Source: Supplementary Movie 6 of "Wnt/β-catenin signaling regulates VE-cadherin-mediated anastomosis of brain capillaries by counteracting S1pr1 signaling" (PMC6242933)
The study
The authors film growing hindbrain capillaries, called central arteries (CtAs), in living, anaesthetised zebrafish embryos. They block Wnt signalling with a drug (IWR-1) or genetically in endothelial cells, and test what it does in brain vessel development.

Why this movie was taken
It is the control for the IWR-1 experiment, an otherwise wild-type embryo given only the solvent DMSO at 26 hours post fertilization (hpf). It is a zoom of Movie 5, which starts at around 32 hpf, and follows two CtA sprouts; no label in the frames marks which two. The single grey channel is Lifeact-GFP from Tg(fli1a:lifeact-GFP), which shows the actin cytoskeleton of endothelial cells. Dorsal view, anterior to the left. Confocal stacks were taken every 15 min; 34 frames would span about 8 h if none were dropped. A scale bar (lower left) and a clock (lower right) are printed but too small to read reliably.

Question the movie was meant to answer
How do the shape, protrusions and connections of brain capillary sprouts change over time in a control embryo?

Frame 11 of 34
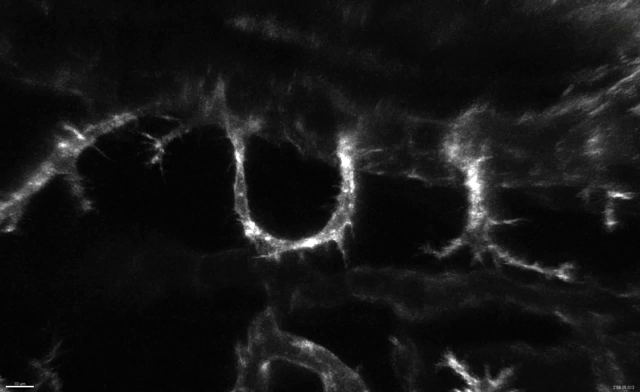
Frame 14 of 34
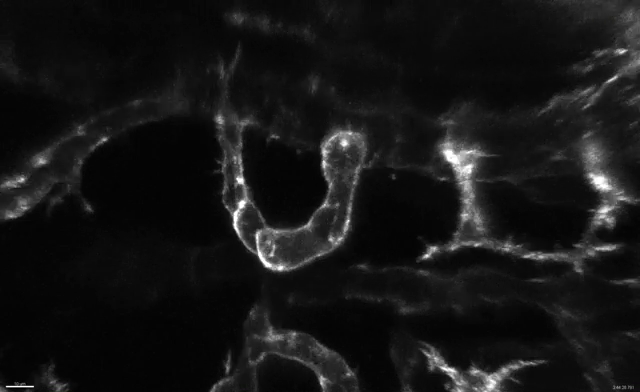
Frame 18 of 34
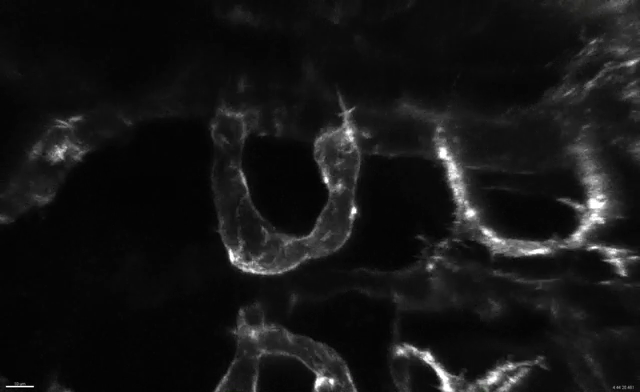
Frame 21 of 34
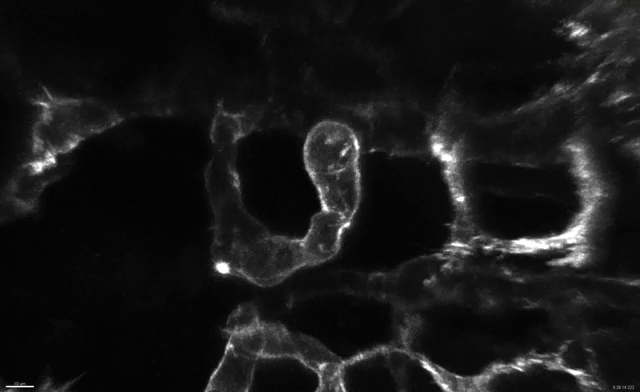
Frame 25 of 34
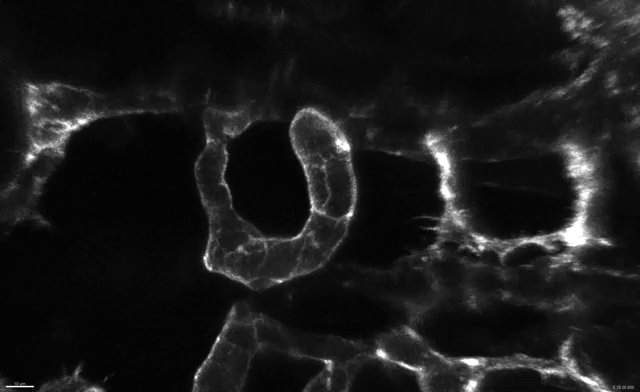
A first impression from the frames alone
An internal boundary keeps returning at the original fusion site. Seen: the tips meet beside the slender sprout's end at about frame 9. After inflation a curved Lifeact boundary lies near that spot at frame 14, collapses by frames 15-16, returns at frame 23, persists through about 26-31, and forms overlapping caps at 33-34. Known: vessels joining by anastomosis must rearrange junctions before their lumens connect. Inference: the fusion junction stays a reversible gate for about 5 h after inflation, so joining and stable lumen continuity may be separate steps. Tube folding or optical overlap at the bend could give similar curves.

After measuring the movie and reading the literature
Recurring vessel "wall" is probably overlapping tubes
A curved line that comes and goes where two growing brain capillaries joined is really in the images, but it looks more like two parts of a bent tube overlapping in a flattened view than a valve that opens and closes, and the depth data needed to settle this are missing.

What cannot be tested comes first. Whether the line at the bend is a wall between two lumens needs z-slices, a junction marker or dye, and none is available in these movies. The cause below is therefore inferred, from one arcade in one embryo.

Two capillary sprouts touch at frame 9, and their arcade inflates in one 15-minute step to frame 14, the event in Fig. 2e. The first reader saw a curved actin line at the bend that vanishes and returns for hours. The lines are there: 10 of 21 inflated frames show a clear cap, oval, circle or nested arc. The shape keeps changing, which argues against one structure that opens and shuts.

The geometry favours overlap. In 5 of the 10 frames (14, 23, 31, 33, 34) outlines cross, close into a ring or nest, as expected when a tube turning out of the plane, or two segments at different depths, are flattened into one picture. A wall shared by two lumens should give one line. In frames 26-30 this is less clear. Wall brightness, tried as a depth cue, was no help in 5 of 10 cap frames.

The bend is not clearly special. Bright mid-lumen peaks occur in 14 of 21 frames there and in 14 of 21 in an equal sector of the right limb. That measure is poor: it missed the circle at frame 31. Similar caps occur at limb tops in Movies 5 and 9 and at other bends. Some in Movies 9 and 11 lie near joins and fit either reading. Movies 7 and 12 stay largely without lumens and test nothing.

One result stands against a purely optical account: the slender limb thins from 30-40 px to 22-31 px while its partner widens. Real kinking or narrowing may contribute. The limb was not wider at frame 32, when no clean cap was seen, but that is a single frame.

I found no mention of this boundary in the passages and figures examined. Even the stronger reading is of a known kind: PMC4401649 describes lumens that collapse and re-form in fusing and regressing zebrafish vessels. Only the site and the hours-long span would be new.

Conclusion: a real image feature, probably a projection of a folded or turning tube (about 65%). A five-hour reversible gate is not supported, though not excluded. Single z-slices from the original stack would settle it.

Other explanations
1. Real transient narrowing, kinking or collapse at the join, about 18%. For: late thinning of the slender limb while the right limb widens; collapse and re-forming is described in PMC4401649. Against: crossing outlines in 5 of 10 cap frames; limb width does not follow the cap at 32-34.

2. Actin-rich junction lines in the tube wall, about 13% as main cause. For: thin cross-lines in the right limb; VE-cadherin and Esama anastomosis rings in fixed CtAs. Against: thick caps continuous with the outer wall.

3. A reversible fusion gate for 5 h, about 4%. For: position near the contact. Against: the same index in an equal control sector (14 of 21 each), changing shape, limb width. No dye or junction marker, so untested rather than excluded.

4. Noise or splicing: rejected; outlines are bright, continuous and present in parent Movie 5.

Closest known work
Nearest: PMC4401649 (opened by keyword). In anastomosis and regression a vessel often passes through a unicellular state with unsteady flow in which the luminal compartment collapses and re-forms in rapid succession. Same: reversible lumen continuity after joining. Differs: subintestinal vessels, with membrane and junction markers. What would be left as new: only the site (hindbrain central arteries) and the several-hour span, both untested here.

PMC11564304 (opened by keyword): DLAV luminal pockets oscillate; immature rings collapse before stable pockets. Trunk vessel, before stable lumen.
PMC8380458 (opened by keyword): collapsed rings and lumens in rasip1 mutants; wild-type continuous lumen within 30 min.
PMC3795766 (opened by keyword): lumen collapse after a new connection in a cranial vessel at 40 hpf.
PMC6119192 and PMC3419171: abstracts only.

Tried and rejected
Mid-lumen brightness as a septum detector: fired as often in an equal control sector, missed the circle at frame 31, fired at 15-16 without a cap. Wall brightness as a depth cue: failed in 5 of 10 cap frames. Slender-limb width against cap presence: one clear late cap-free frame (32), so not a test. Splicing rejected. Movies 7 and 12 as contrasts: largely uninflated. Movie 5 to frame 56: arcs continue at the corner and no disconnection was seen.

